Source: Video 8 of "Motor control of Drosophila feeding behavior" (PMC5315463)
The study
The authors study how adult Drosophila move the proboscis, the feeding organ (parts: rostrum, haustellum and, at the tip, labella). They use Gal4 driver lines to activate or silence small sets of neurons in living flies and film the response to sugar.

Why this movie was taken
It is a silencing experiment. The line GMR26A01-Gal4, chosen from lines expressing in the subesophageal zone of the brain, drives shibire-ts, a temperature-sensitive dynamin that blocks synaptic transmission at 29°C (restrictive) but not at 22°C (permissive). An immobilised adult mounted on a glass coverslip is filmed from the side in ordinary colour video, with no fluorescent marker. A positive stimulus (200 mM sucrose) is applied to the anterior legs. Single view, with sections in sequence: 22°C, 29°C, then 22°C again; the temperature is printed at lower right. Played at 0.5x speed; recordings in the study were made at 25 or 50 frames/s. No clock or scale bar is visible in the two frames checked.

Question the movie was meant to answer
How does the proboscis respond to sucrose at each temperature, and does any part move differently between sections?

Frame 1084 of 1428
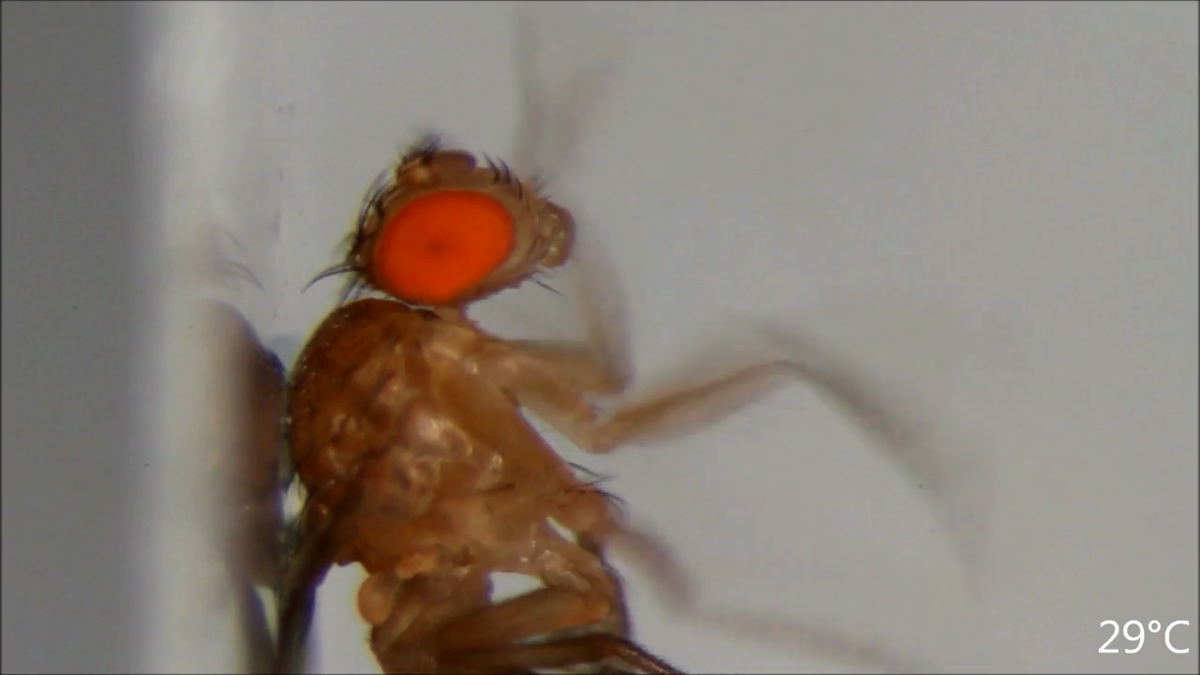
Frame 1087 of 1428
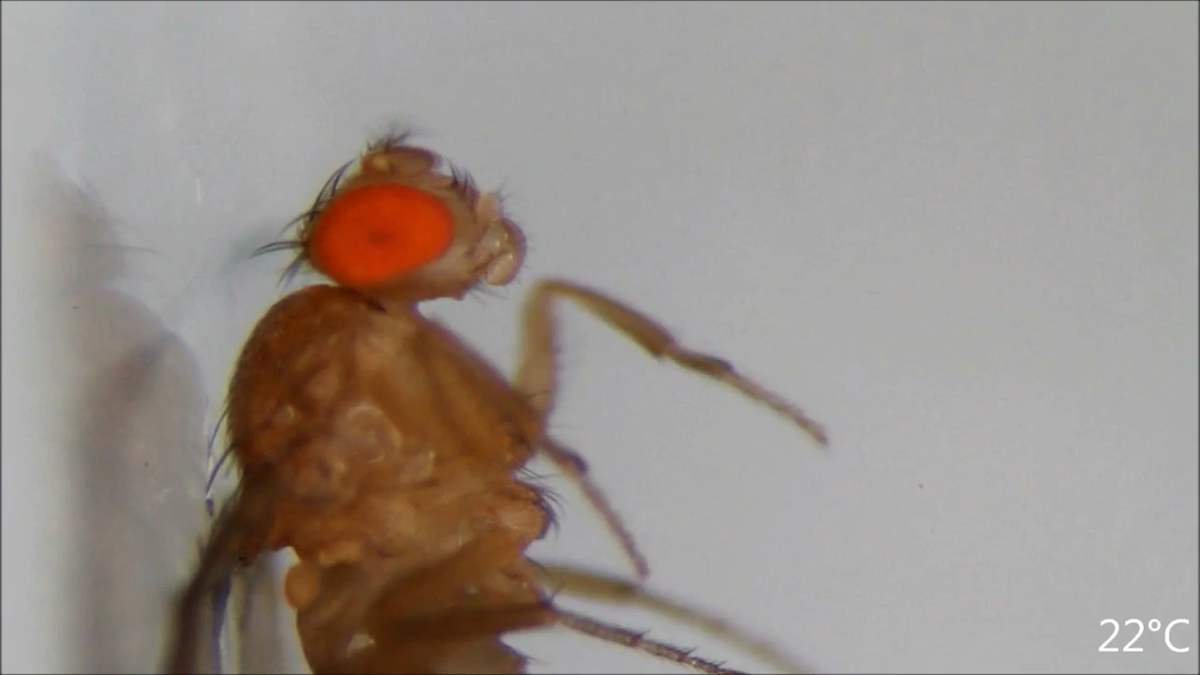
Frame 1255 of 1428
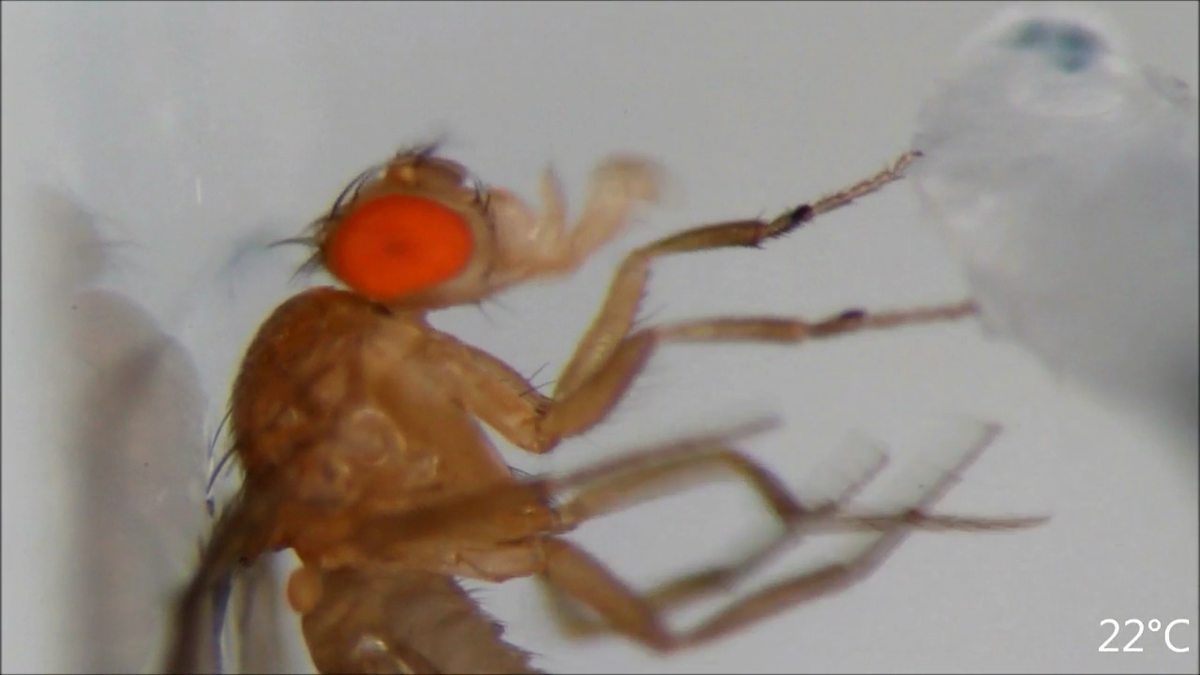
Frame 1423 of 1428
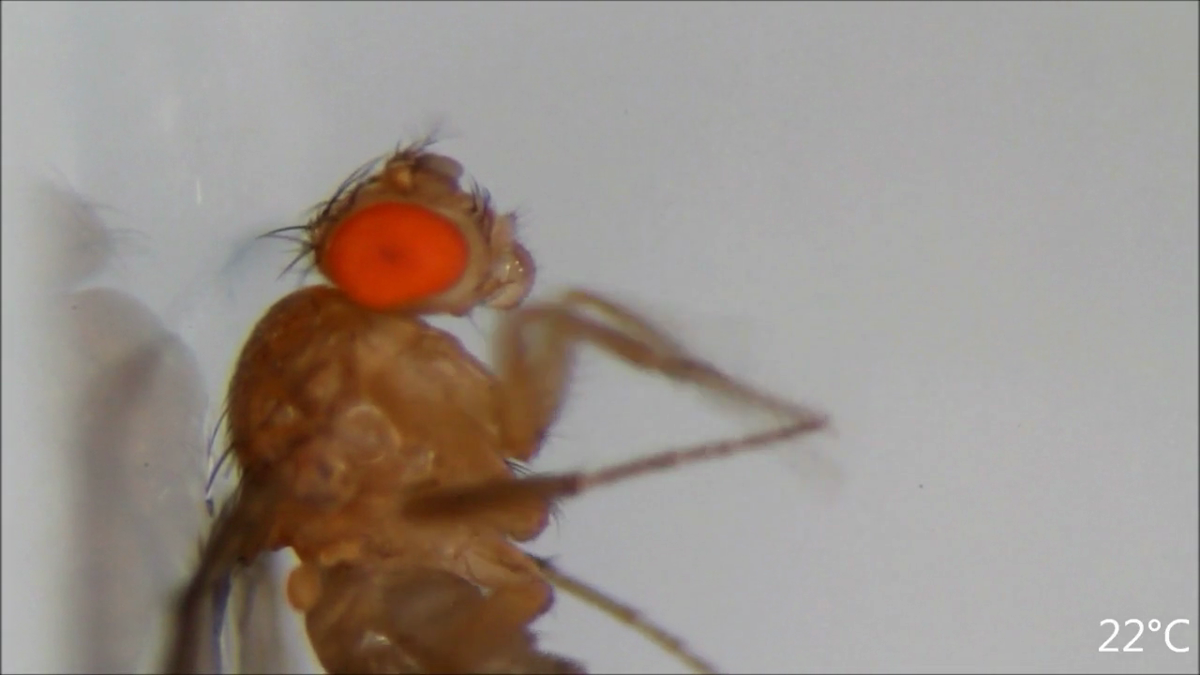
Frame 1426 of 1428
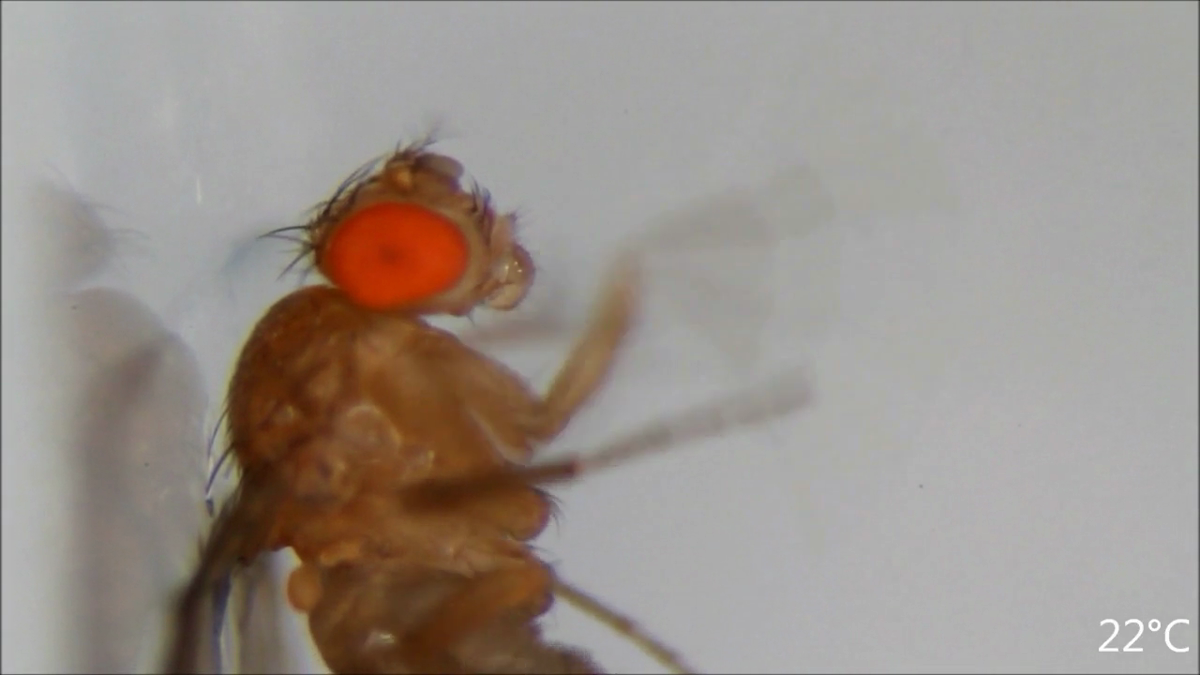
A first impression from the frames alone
The haustellum reopens after cooling but keeps refolding, whereas before silencing it mostly stayed open. Seen: in the first section the haustellum is open in the sampled views at 208, 246, 262 and 284 and mainly tilts up and down. After cooling it alternates between open (1159, 1235) and doubled up with the labella raised (1255, 1311), over a dozen times by the earlier notes. The raised pose resembles the 29°C pose. Inference: recovery may be incomplete, so that extensor drive can be started but not held. Continued sugar contact, or still forelegs that no longer support the haustellum, could equally expose a normal reach-and-refold cycle. The notes treat refolding as normal, but the first section does not clearly show it.

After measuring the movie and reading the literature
Proboscis folding also occurred before silencing, same fly
After cooling, this one fly's feeding organ folds and reopens about 14 times during sugar contact, but the same fly folded it about 8 times in a shorter bout before its neurons were ever silenced, so the folding by itself is not a sign of incomplete recovery.

Needed tests that could not be run: hold time per extension, graded recovery times, and temperature-cycled flies without shibire-ts. What follows rests on one GMR26A01 fly and four comparison movies.

The fly is given leg sugar before, during and after blocking output of GMR26A01 neurons, which include a haustellum-extending motoneuron. The lead was that after cooling the haustellum opens but cannot stay open, whereas before it stayed open.

Half is right. In the return section the haustellum opens about 16 times and folds at least 14 times. The contrast comes from sparse stills: in the first section it also folds about 8 times between about 8 full extensions. Frames 208 and 283, cited as open, are flexed. Median spacing of extensions is 14 movie frames before and 12 after.

Several measurements go the other way. After cooling, folds are deeper (median bend 63° against 44.5°), more frames are folded (39% against 25-29%), reach is about 12% shorter, and the open pose drifts upward through the bout (rho 0.65 for bend). The first section also starts with a longer hold (178-193). These are unblinded annotations of non-independent cycles, at p about 0.05 for the bends. The sections are unmatched: the wand stays on the forelegs until about 1333 in one and leaves early in the other, head and leg posture differ, and picture rates differ. Which of these matters is untested.

Incomplete recovery is possible but weakly supported. Reach is about 2.0 eye lengths after cooling and 2.2 before, against 1.2-1.4 in the most-open 29°C frames. Open frames are about half in both 22°C sections, and fold depth does not grow (rho -0.03).

In the other movies, judged by eye, fold-and-reopen is clear in 2 of 4: an 18B07>shi-ts fly before warming and Gr5a>Chrimson under red light. It is partial in one: an 81B12>shi-ts fly raises and lowers the haustellum before warming without doubling it up. The wild-type clip has one extension and cannot test it.

The source paper describes Gr5a-driven 'repetitive complete extensions' mimicking sucrose, calls GMR26A01 silencing fully reversible, and excludes flies with incomplete responses after cooling. Figure 6B uses single stills; Figure 5-figure supplement 1 times first extensions only. McKellar 2020 reports repeated extension through a range of angles to leg sugar held out of reach.

The refolding is therefore most simply known, repeated reaching at unreachable sugar. What remains is an uncontrolled 18° fold-depth difference in one fly.

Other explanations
1) Incomplete recovery of extensor output, started but not held (about 10%). FOR: deeper folds, more folded frames, 12% shorter reach, no long first hold like 178-193. AGAINST: about 16 openings to near straight; open frames 51% against 50-57% before; spacing not longer; fold depth does not grow in the bout (Spearman -0.03, p=0.92). The open-pose bend does shift in the upward, less-extended direction during the bout (-37° early, about +5° late; rho 0.65, p=0.007; haustellum elevation rho 0.78, p=0.0004), which could be read as weakening drive; it partly goes with a rising rostrum (eye-knee line -5° to about +5°). Not excluded, because hold time is unresolved. 
2) Fatigue or habituation over a longer bout (about 5%): the same upward drift of the open pose fits; unchanged fold depth does not. Untested. 
3) Sparse sampling by the first reader: shown to explain the claimed open-versus-refolding contrast (208 and 283 misread, other folds not sampled), but not the cycling or the residual depth difference. 
4) Forelegs propping or pushing the haustellum: they overlap it at 235-268 and 298 in section one; contribution untested.

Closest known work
Nearest: PMC7316511 (McKellar 2020, passages opened): with sucrose on the legs held out of reach, 'the proboscis is extended repeatedly in search of the sucrose, moving through a range of angles'; muscle 3 is a haustellum flexor, muscle 4 an extensor. Same behaviour and similar stimulus; no shi-ts recovery comparison. PMC5315463 (source, passages opened): repetitive complete extensions. PMC3384023 (passages opened): extensions scored over repeated tarsal sucrose trials, no within-bout joint movement. Left as new: only the uncontrolled 18° fold-depth difference in one fly. One search for shi-ts recovery found no paper on proboscis kinematics, which is weak evidence of absence.

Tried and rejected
Automatic proboscis segmentation was not attempted because moving pale legs overlap the haustellum. Eye length failed as a per-frame scale where a leg crossed the eye (83-125 px instead of about 136), so first-section reach was rescaled to 136 px; the same occlusion may shift the eye centroid and so the first-section open bends and reach. Hold time per extension was not measured (too few pictures per cycle). Video 2 opened in folder other10, Video 5 in other13, Video 13 in other5; title cards confirmed the last two, Video 2 rests on the file opened and its red/blue light. Three view calls failed because the movies were not yet opened (16-18). No quantitative bend was measured in the other movies; those comparisons are by eye.

